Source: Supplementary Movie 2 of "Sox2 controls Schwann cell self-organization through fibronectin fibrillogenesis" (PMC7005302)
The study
The authors use the rat Schwann cell line RSC96, which has almost undetectable Sox2 protein, and overexpress the transcription factor Sox2 by retroviral infection to study how it affects cell behaviour and the extracellular matrix.

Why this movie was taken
It shows one Sox2-overexpressing clone (SCSox2/Cl2) in maintenance medium with 10% fetal bovine serum, to be compared with a separate movie of wild-type RSC96 cells. It is a single panel of transmitted-light imaging with a 10X objective at 37 °C; the cells carry no fluorescent marker here. The coloured, numbered lines are overlaid tracks of single cells made with MTrackJ; colours only tell tracks apart. The paper says tracking covered 42 hours. Frames are stated to be 25 min apart for 72 hours (the methods say 85 hours), but the file has 317 frames, which does not fit either, so real time per frame is unsure. No clock or scale bar is visible in the first or last frame.

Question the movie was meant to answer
How do Schwann cells overexpressing Sox2 move and arrange themselves over time in culture?

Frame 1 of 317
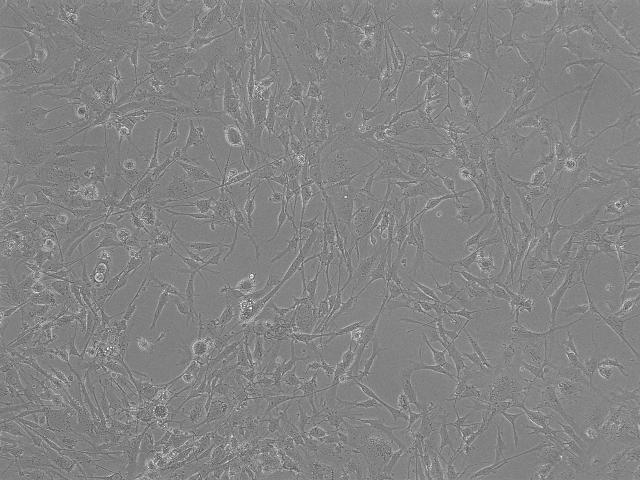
These Sox2-overexpressing Schwann cells form a dense but unfinished network, attached, spread and touching many neighbours, with patches of bare substrate still open between them. Most cells are spindle-shaped or have several long, thin processes, and in places neighbouring cells lie side by side in short streams that curve around the gaps; elsewhere their axes cross. So some local alignment already exists, but no order runs across the whole culture. A scattering of rounded, bright-edged cells could be dividing, detaching or dying, which one unlabelled frame cannot separate. Some broad, flat, granular cells lie among the spindles.

In nerve, Schwann cells elongate along axons; here no axons are evident, so neighbours and the matrix on the dish probably provide most of the guidance. Sox2 marks immature Schwann cells and returns after injury, when other work shows it holds back myelination and, through N-cadherin, helps the cells group into cords that guide regrowing axons. RSC96 cells normally have almost no Sox2, so the clone tests what adding it does. Serum supports division and adhesion, so crowding may also change the pattern. The movie asks whether these cells wander individually or move together and build larger arrangements; no tracks are drawn yet, so motility remains unknown.

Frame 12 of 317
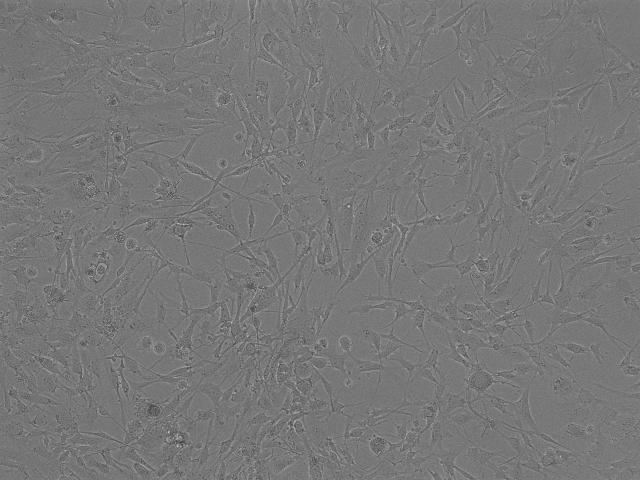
The Sox2-overexpressing cells are actively migrating and rearranging, so the network is dynamic rather than fixed. Spindle cells around the large bare patch changed position and shape within a few frames. They reached into it, joined end to end as a thin arc along its edge, and then partly broke that arc up, so the patch is now split into smaller gaps by cells and processes. Probably leading processes grip the substrate while the cell bodies are pulled after them by actomyosin, and contacts with neighbours form and release. Division probably adds cells too: at the patch's edge, one rounded cell becomes two smaller touching bodies between frames 1 and 2, and these have flattened into spread cells by about frame 5.

Cells still cross at many angles; short streams persist, but no wider alignment has emerged. Another rounded pair and a dark, granular rounded cell stay almost in place throughout, which argues against ordinary mitotic rounding for these and suggests dying or poorly attached cells. The fading bright halos elsewhere follow a field-wide contrast change, so they do not show cells flattening.

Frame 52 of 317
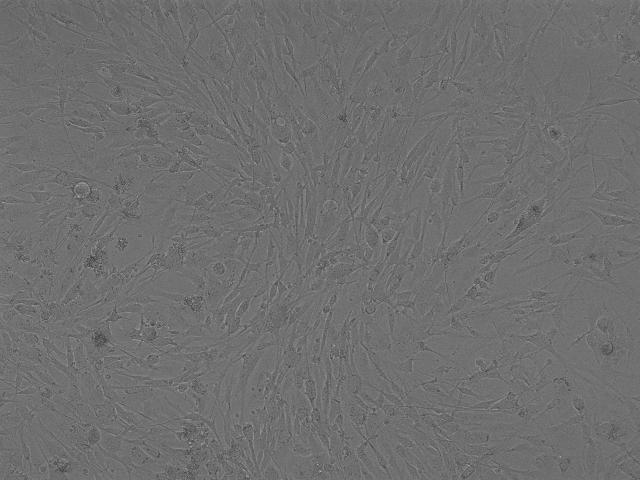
The Sox2-overexpressing cells are shifting from a crossing network to a shared alignment. Spindle cells through the middle of the culture turn side by side, and by about frame 39 they form a broad stream that fans out at both ends, with its cells closely packed by frame 52. Most central gaps close, while the flanks keep bare patches and more mixed orientations.

Probably, crowded elongated cells that collide at shallow angles rotate into line and then guide their neighbours. N-cadherin contacts, cell traction and newly deposited matrix could stabilise that direction, but none is visible here. Crowding alone aligns other spindle-shaped cells, so Sox2's role needs the wild-type comparison. Migration and division could both have filled the gaps.

The rounded pair breaks down into dark granular material, which supports cell death. The dark granular cell, previously nearly stationary, has been displaced relative to that pair, so it may be moving or carried by neighbours.

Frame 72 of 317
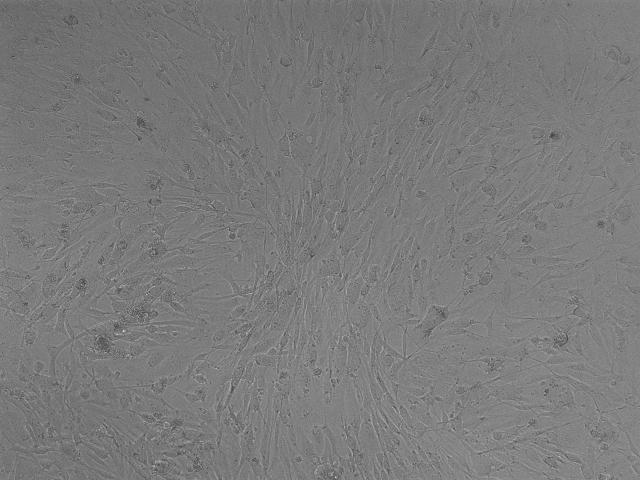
The Sox2-overexpressing cells are keeping their central stream while its order spreads outward. The stream still fans at both ends, and more spindle cells on the flank to its right now lie parallel to the fan's edge, although lower on that flank cells still cross around open ground. Stable order alongside changing cell positions suggests that neighbours, and possibly deposited matrix, preserve a shared axis as individuals move.

One broad granular cell shows this motility clearly. It travels several cell lengths toward the stream on a nearly straight path, with its dark granules mostly at the rear. This persistence suggests stable front-rear polarity, probably protrusion in front and actomyosin contraction behind, with guidance from aligned neighbours possible. A compact dark cell on the left flank barely moves, so motility is uneven.

Nearby, a bright rounded cell breaks into several lobes at frame 55, becomes two equal spheres by about frame 60, and is a single larger sphere again by frame 64. At frame 67 only a flat, mottled patch lies in its place. No two daughters separate, so this may be a division that failed and re-spread as one cell; blebbing, or detachment over a cell already lying there, could look similar.

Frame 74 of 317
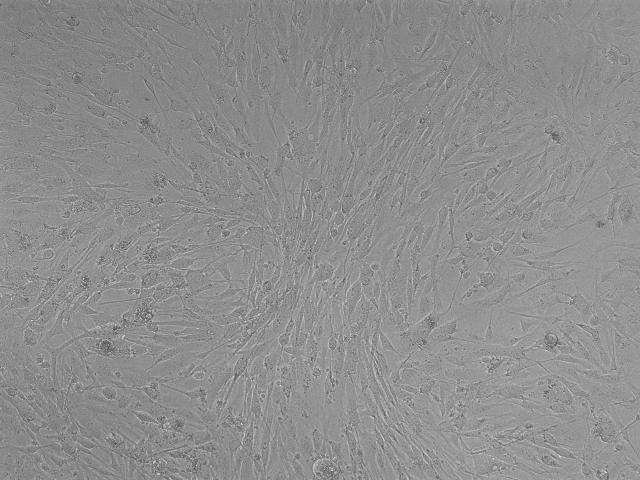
The Sox2-overexpressing cells hold their overall pattern while individuals keep moving within it: the central stream still fans at both ends, and the flank to its right keeps crossing spindle cells and open ground. Apparent gains in cell number or outline mostly follow a field-wide contrast change.

The broad granular cell has slowed near the stream's edge. It stretches into a narrower form by frame 73 and creeps only a short way further, with thin processes extending from its front and rear, though neighbours may contribute some of these. Its granules now sit in two clusters toward opposite ends, so the rear-weighted arrangement noted earlier was temporary. Probably the front is gripping substrate or touching neighbours while rear adhesions release slowly, but two frames cannot show whether contact caused the slowing.

Further out on this flank, a dark granular cell becomes more clearly spherical while drifting slightly toward the stream. Mitotic rounding or dying are both possible, and no division follows yet.

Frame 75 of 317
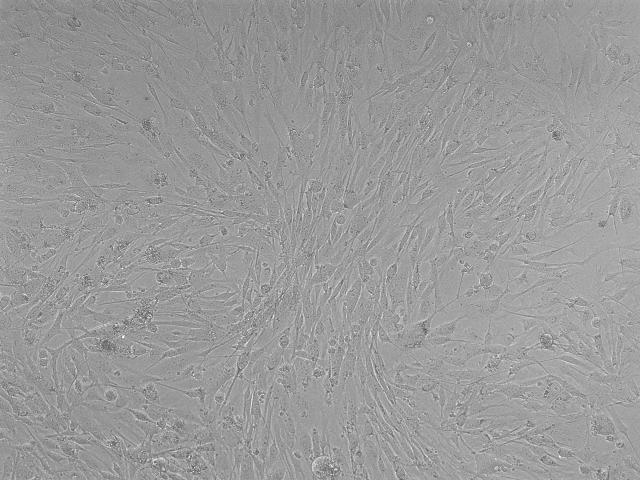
The Sox2-overexpressing cells keep the fanned central stream while those on the flank to its right keep remodelling their shapes and contacts. The broad granular cell shifts slightly farther, still slowly, and a long thin thread behind it, running to a small granular cell, changes its angle. This may be a trailing process or a neighbour's process under tension, slow to release.

Between this cell and the open ground, an angular granular cell becomes rounder with a scalloped edge, almost in place. It has probably lost adhesion or tension; blebbing before death and mitotic rounding both remain possible. Near the far edge, a spindle cell now has forked processes, one reaching a small dark granular body. That could be exploratory contact with a neighbour or with debris.

The spherical cell noted earlier stays round but looks more granular, without dividing, which leans slightly toward dying rather than mitosis.

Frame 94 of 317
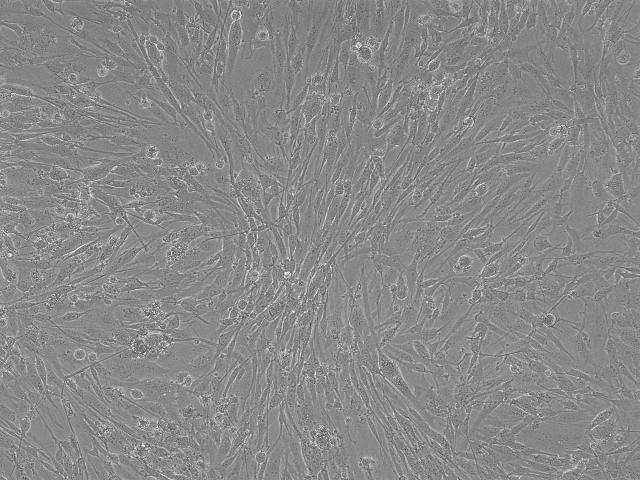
The Sox2-overexpressing cells are recruiting wanderers into the stream and extending local order. The broad granular cell stops at the stream's edge, turns and by about frame 85 lies elongated along its neighbours, then barely moves. This supports contact guidance: aligned neighbours, perhaps with matrix, probably redirect its polarity. On the lower left flank, once-mixed spindle cells now form a parallel band, angled differently from the stream, so order is arising as separate domains.

Next to that band, the compact dark cell drifts toward the stream until about frame 85 while the string of granular cells beside it gathers into a clump. A long, straight thread anchors the clump to the far side, suggesting tension. Contraction, cell adhesion or debris collecting could each explain this; N-cadherin is only a possibility.

The spherical granular cell on the right flank still has not divided, further weakening mitosis. Brighter halos largely follow changing contrast, so they do not establish more rounding.

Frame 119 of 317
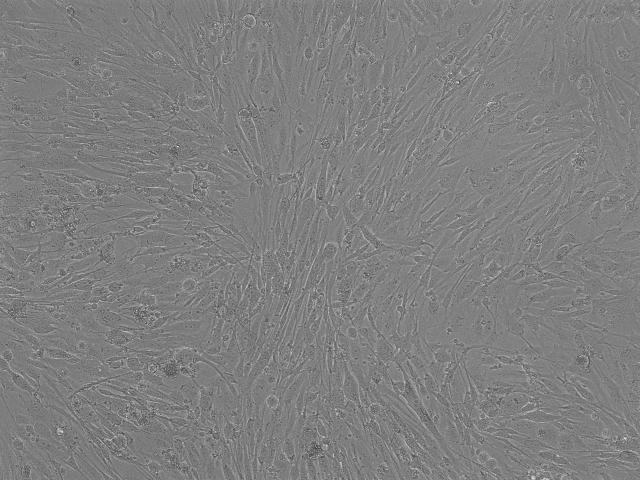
The Sox2-overexpressing cells are turning local order into a field-wide mosaic. The central stream persists, while spindle cells on the left flank now lie mostly parallel across its side and those on the right extend its fan outward. Steeply different orientations still meet at the stream's left edge. Probably, crowding and contact guidance align close neighbours, but regions that began with different axes cannot merge smoothly. Other spindle-cell layers form similar domains, so this does not by itself show a Sox2 effect.

On the lower left flank, the granular clump becomes more compact and drifts slightly toward the stream. Beside it a pale, broad cell or process becomes a smooth arc stretching toward the stream by frame 107, and remains. The once-straight thread on the other side now bends, suggesting reduced tension or remodelling. Contact adhesion or debris clearance could be involved.

The dark spherical cell on the right flank drifts away from the stream, still undivided, so prolonged mitosis is unlikely. Fading halos follow falling contrast and do not show flattening.

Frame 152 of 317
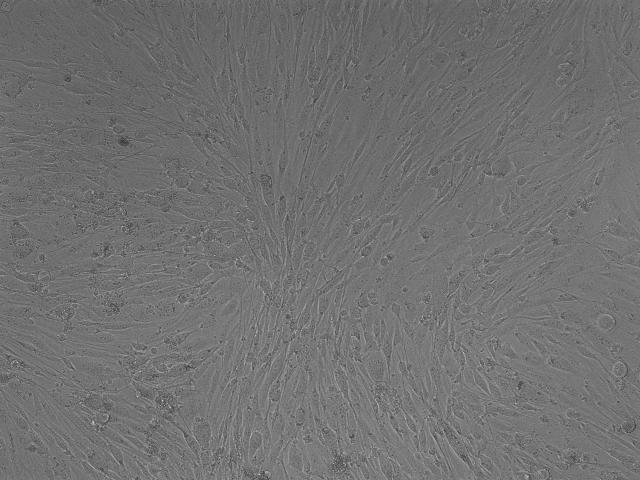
The Sox2-overexpressing cells are smoothing the joins between their aligned domains. Above the stream's narrow waist, spindle cells arriving from the left flank now curve into line with it, and on its right several previously crossing cells lie along the fan, so neighbouring axes can partly merge by gradual bending. At the waist and below it, left-flank cells still meet the stream at an angle. Probably, repeated contact guidance turns border cells a little at a time.

Division continues inside the crowded layer. On the left flank, a broad flat cell draws in, is a sphere at frames 131-135, splits into three rounded lobes at 136-137, and spreads again as at least two flat bodies by frame 142. The re-spreading favours mitosis over death, and three lobes suggest an abnormal, multipolar division.

The granular clump travels from the lower left flank to the stream's edge, becoming compact with bright, raised parts by frame 130, then moves down along the cells and leaves the view at about frame 152. Another clump within the stream shifts only about a quarter as far, and a small dark body on the left flank creeps the opposite way along its neighbours' axis. Field drift therefore cannot explain this; aligned cells probably haul attached aggregates. Whether the clump contains live cells or debris is unclear.

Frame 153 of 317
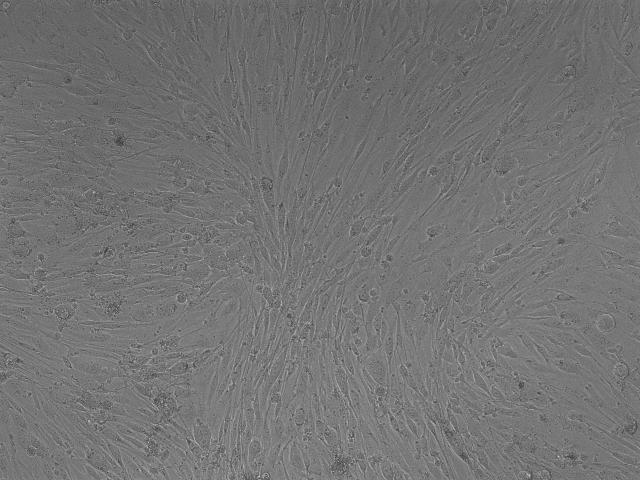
The Sox2-overexpressing cells keep their domain pattern, with the fanned stream and its joins unchanged, while individual cells within it alter their attachment. On the lower left flank, a small granular, angular body at the end of an elongated neighbour becomes a compact sphere with a sharp rim, almost in place, within one frame. It is only about half as wide as the sphere that split into lobes earlier on this flank, so a shrunken, dying cell or a fragment is more likely than a cell rounding for mitosis. A granular cell farther out also becomes rounder, and on the right flank a broad cell beside the fan takes on a more circular outline.

Lower on the left flank, a body with a bright curved rim loses that rim, leaving granules; flattening, collapse or a focus change could explain this. The large granular clumps hardly move, so their transport is slow compared with these shape changes.

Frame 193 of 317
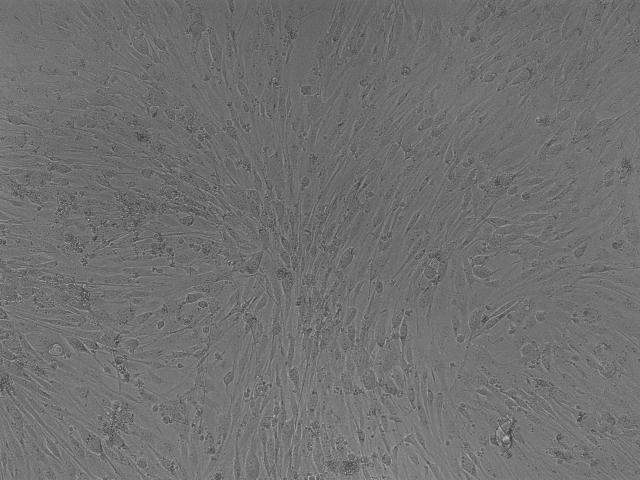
The Sox2-overexpressing cells keep their central stream and angled domains while cells and aggregates travel along them, so the pattern acts more like a set of tracks than a frozen sheet. A dark, granular rounded cell or small cluster moves from above the waist down the stream's axis, nearly pauses around frames 173-180, then advances faster. On the left flank, the small dark body that had crept away from the stream turns back toward it between about frames 155 and 180, and lower down a granular clump stays put until the 180s, then shifts away from the stream. Aligned cells probably carry such bodies through adhesion and traction, in either direction.

Another large clump, near the stream's lower left edge, stays compact until frame 166, then stretches into a looser string by frame 173, so aggregation is not one-way. Granular clumps now also stand out on the right flank, and a bright, raised body comes in from the lower edge by frame 186, then stays. Cell death, loosened cells or piling up by crowding could each contribute. The small sphere from the last note stays round, dark and undivided for more than ten frames before rounded neighbours obscure it, which further weakens mitosis.

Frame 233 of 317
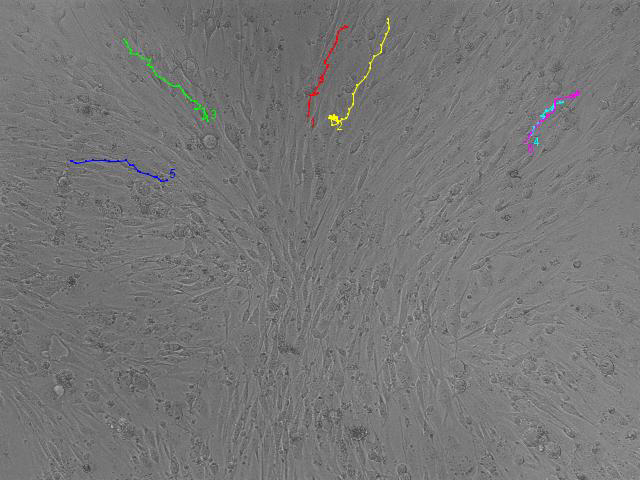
The Sox2-overexpressing cells are travelling along their own alignment and converging on the stream's waist. The first tracks follow six chosen cells: 1 and 2 descend the upper fan, 3 and 5 come in from the left flank, and 4 and 6 curve in from the right, each roughly parallel to surrounding spindles. Cells 4 and 6 keep nearly the same route, and a round cell just ahead of 3 shifts with it, suggesting local collective flow, probably from contact guidance and shared traction. Selection may exaggerate the convergence.

Speed varies: cell 2 advances quickly until frame 213, then jitters almost in place, while 3 progresses more steadily.

Clumps move both ways below: one slips down through the waist and slows, while another in the lower stream creeps up. On the right flank, more cells now lie along the fan where they once crossed, and the bright raised body there becomes a cluster of rounded bodies, its identity still unclear.

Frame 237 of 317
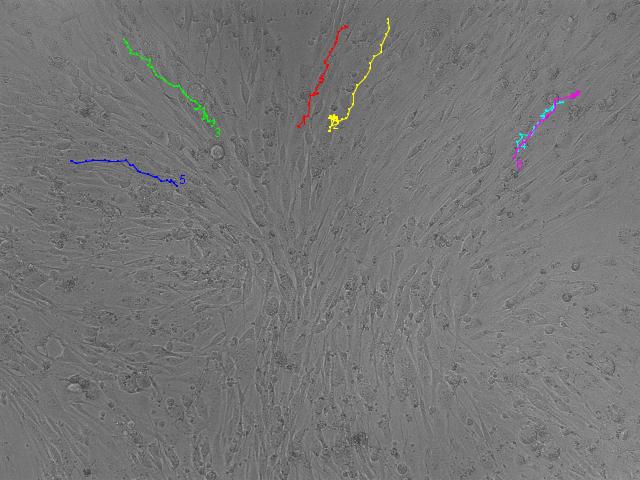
The Sox2-overexpressing cells keep converging on the waist without changing the mosaic, and their advance is stepwise and uneven. Cells 3 and 5 move a short way farther in from the left flank, and the round cell ahead of 3 advances with it at almost the same spacing, supporting local co-movement. Whether this cell is carried or crawls itself is unclear.

On the right, 6 continues toward the stream while 4 sidesteps before resuming roughly the same route. Small dark bodies just ahead of them hardly shift, so field drift cannot explain the advance. Cell 1 turns obliquely toward the stream's axis, whereas 2 stays mostly confined, with only a small downward displacement. Neighbours probably bias direction without locking cells together; adhesion turnover and crowding could cause the pauses and sidesteps.

On the lower left flank, the bright body beside a granular clump becomes less round and shifts toward the stream, but spreading, collapse and a focus change remain indistinguishable.

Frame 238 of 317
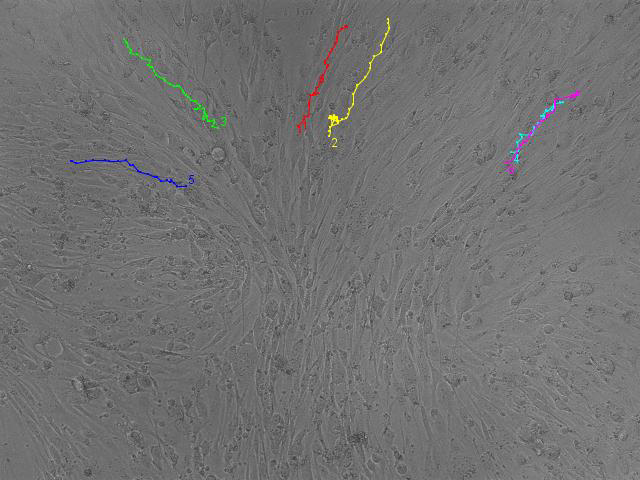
The Sox2-overexpressing cells continue their uneven flow toward the waist, with the fan and its joined domains unchanged. Cell 5 takes the clearest step on the left, toward the stream, while cell 3 nearly pauses. The round cell just ahead of 3 also barely shifts, so the two slow together. That fits physical coupling or a shared local obstruction, but one interval cannot separate these from coincidence. Cells 1 and 2 each edge a little farther down the fan. Cell 2 has therefore begun to leave its earlier confinement, though only slightly. On the right, 4 and 6 continue along nearly the same route.

Probably, each cell grips and releases the substrate at its own pace, while aligned neighbours keep the overall direction.

On the lower left flank, the body beside the granular clump stays bright but narrows and stands along the clump's outer side. It has probably kept its raised, poorly attached state while shifting with the clump, rather than collapsing or flattening.

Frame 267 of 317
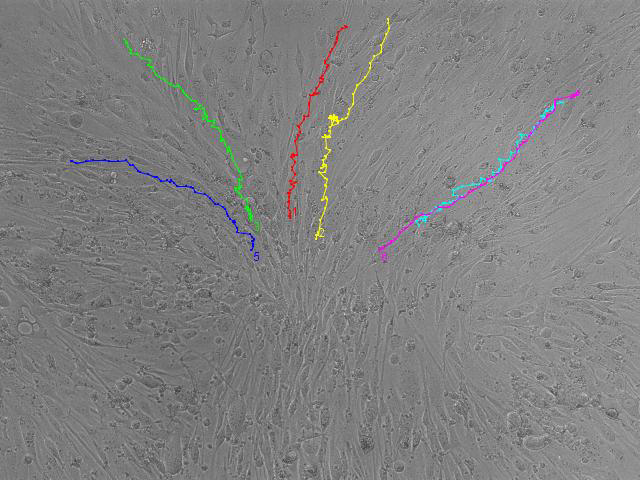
The Sox2-overexpressing cells are converging strongly on the waist, and incoming cells turn to follow the stream. Cells 3 and 5, which started well apart on the left flank, bend downward and now lie close together at the stream's edge. Cells 1 and 2 descend the fan along nearly parallel routes. Curving with the local alignment fits contact guidance, although matrix tracks or traction from neighbours could also steer them.

Timing remains individual. Cell 2 speeds up and ends slightly ahead of 1, which nearly pauses between frames 257 and 262, while cell 3 dithers before advancing again. On the right, 6 advances quickly around frames 248-253, and 4 backtracks and falls behind. Both keep nearly the same path, so they share a direction more than a speed. Cell 6 also moves past a large granular clump that hardly shifts, so cells probably slip past neighbours by renewing adhesions.

Cell 3 draws level with the round cell and passes it, so my suggestion of physical coupling now looks weaker.

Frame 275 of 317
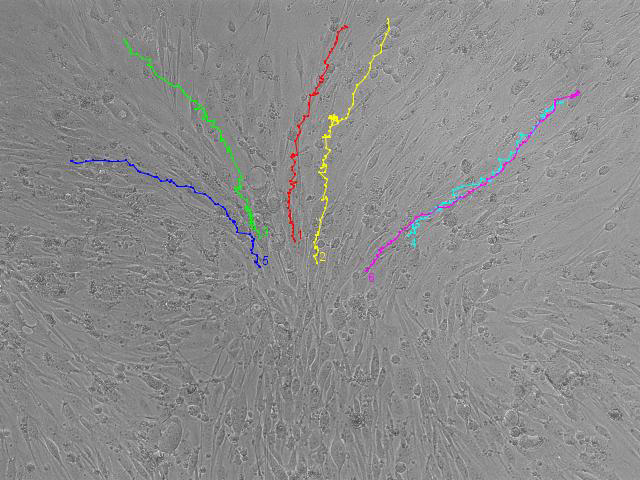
The Sox2-overexpressing cells keep converging on the waist, and their paths bend further into the stream's axis. Cell 6 nearly pauses until about frame 270, then advances on a steeper downward course, while 4 dithers beside the clump before stepping down at the end. This strengthens the case for contact guidance, since heading changes as local cell alignment changes. Cell 1 descends fairly steadily, 2 moves in two spurts, 5 follows the stream's edge, and 3 gains little ground and falls behind.

Convergence is not a one-way current. A dark granular rounded cell near the shared route of 4 and 6 moves away from the stream, about as far as 6 moves toward it, and the dark clump in the lower stream creeps up toward the waist. Alignment therefore probably provides an axis, while each cell's polarity, or the traction of its carriers, sets direction along it. The six chosen tracks do not sample these counter-movements.

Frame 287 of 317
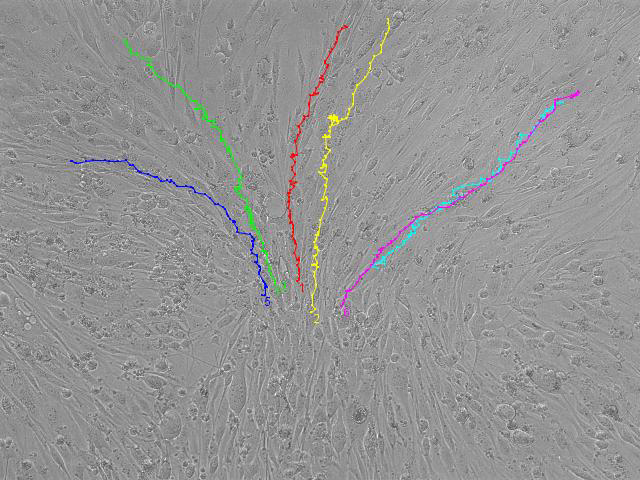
The Sox2-overexpressing cells now funnel into the narrow waist, with tracked cells from both flanks drawing closer together as they turn along the stream. Cell 3, which had been falling behind, makes the largest gain and draws almost level with 5, its close neighbour. Cell 4 steps back beside the earlier route of 6. Lost ground was therefore a pause rather than an exit from the stream, and local alignment probably keeps the heading available when a cell resumes.

The cells still do not share a clock. Cell 5 advances until about frame 281, stalls, then moves again by frame 287; 2 creeps, then surges between frames 281 and 285 as 5 waits. Cell 6 slows after frame 281 and steepens its course. Separate cycles of adhesion and contraction could explain this, as could brief jams among crowded neighbours.

The dark clump in the lower stream barely shifts, arguing against drift of the whole field. Its near-stillness also shows that the downward movement is not uniform along the stream.

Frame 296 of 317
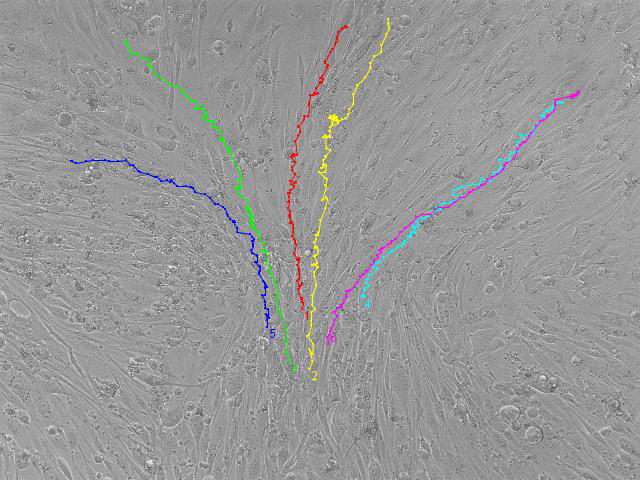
The Sox2-overexpressing cells are now packing into the waist itself, with incoming routes merging toward the stream's axis. Cell 3 makes a fast, almost continuous run, passes 5 and 1, and ends level with 2 about half as far away sideways as before. Its sustained polarity after long dithering suggests that local alignment steers cells while adhesion release or free space sets the pace. Cell 2 surges, pauses around frames 293-295, then resumes; 1 dithers until a late step. Cell 6 holds back until frame 291 before descending, and 4 turns steeply along the stream, as 6 did earlier.

The dark clump in the lower stream now slips a little downward and looks looser, reversing its earlier upward creep, so transport direction can change.

On the left flank, near 5's starting route, small bright spheres grow and by frame 296 sit on a rounded body drifting slightly toward the stream. Apoptotic blebbing is likely, but debris clinging to or being engulfed by a cell could look similar.

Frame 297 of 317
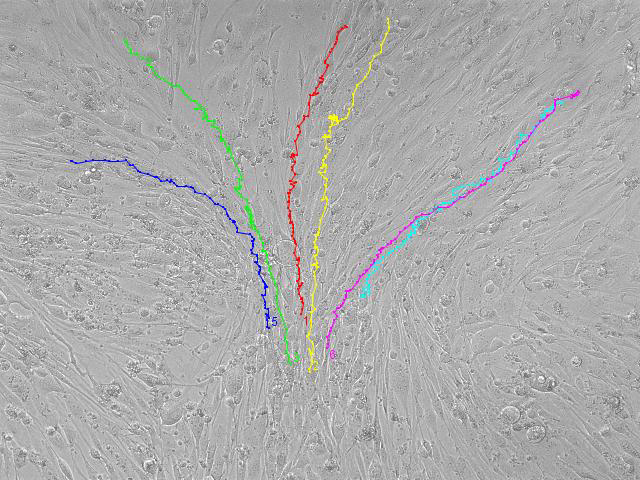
The Sox2-overexpressing cells keep the same funnel pattern, but their inward flow is briefly mixed. Cell 6 takes the clearest step, down along the stream's axis, and cell 1 edges down too, while 2, 3, 4 and 5 stall or slip slightly back. Cell 3's fast run has therefore paused just after it drew level with 2, in the crowded waist. Most of these backward steps are about as small as the jitter along the tracks, so they do not show a reversal of direction.

The dark clump in the lower stream and the large rounded bodies on the right flank hardly shift, so field drift does not explain the mixed movement. Probably each cell alternates between gripping and releasing its adhesions, and tight packing may add brief jams, while aligned neighbours preserve the axis.

The sharper cell outlines follow a field-wide contrast change, so they do not establish new rounding.

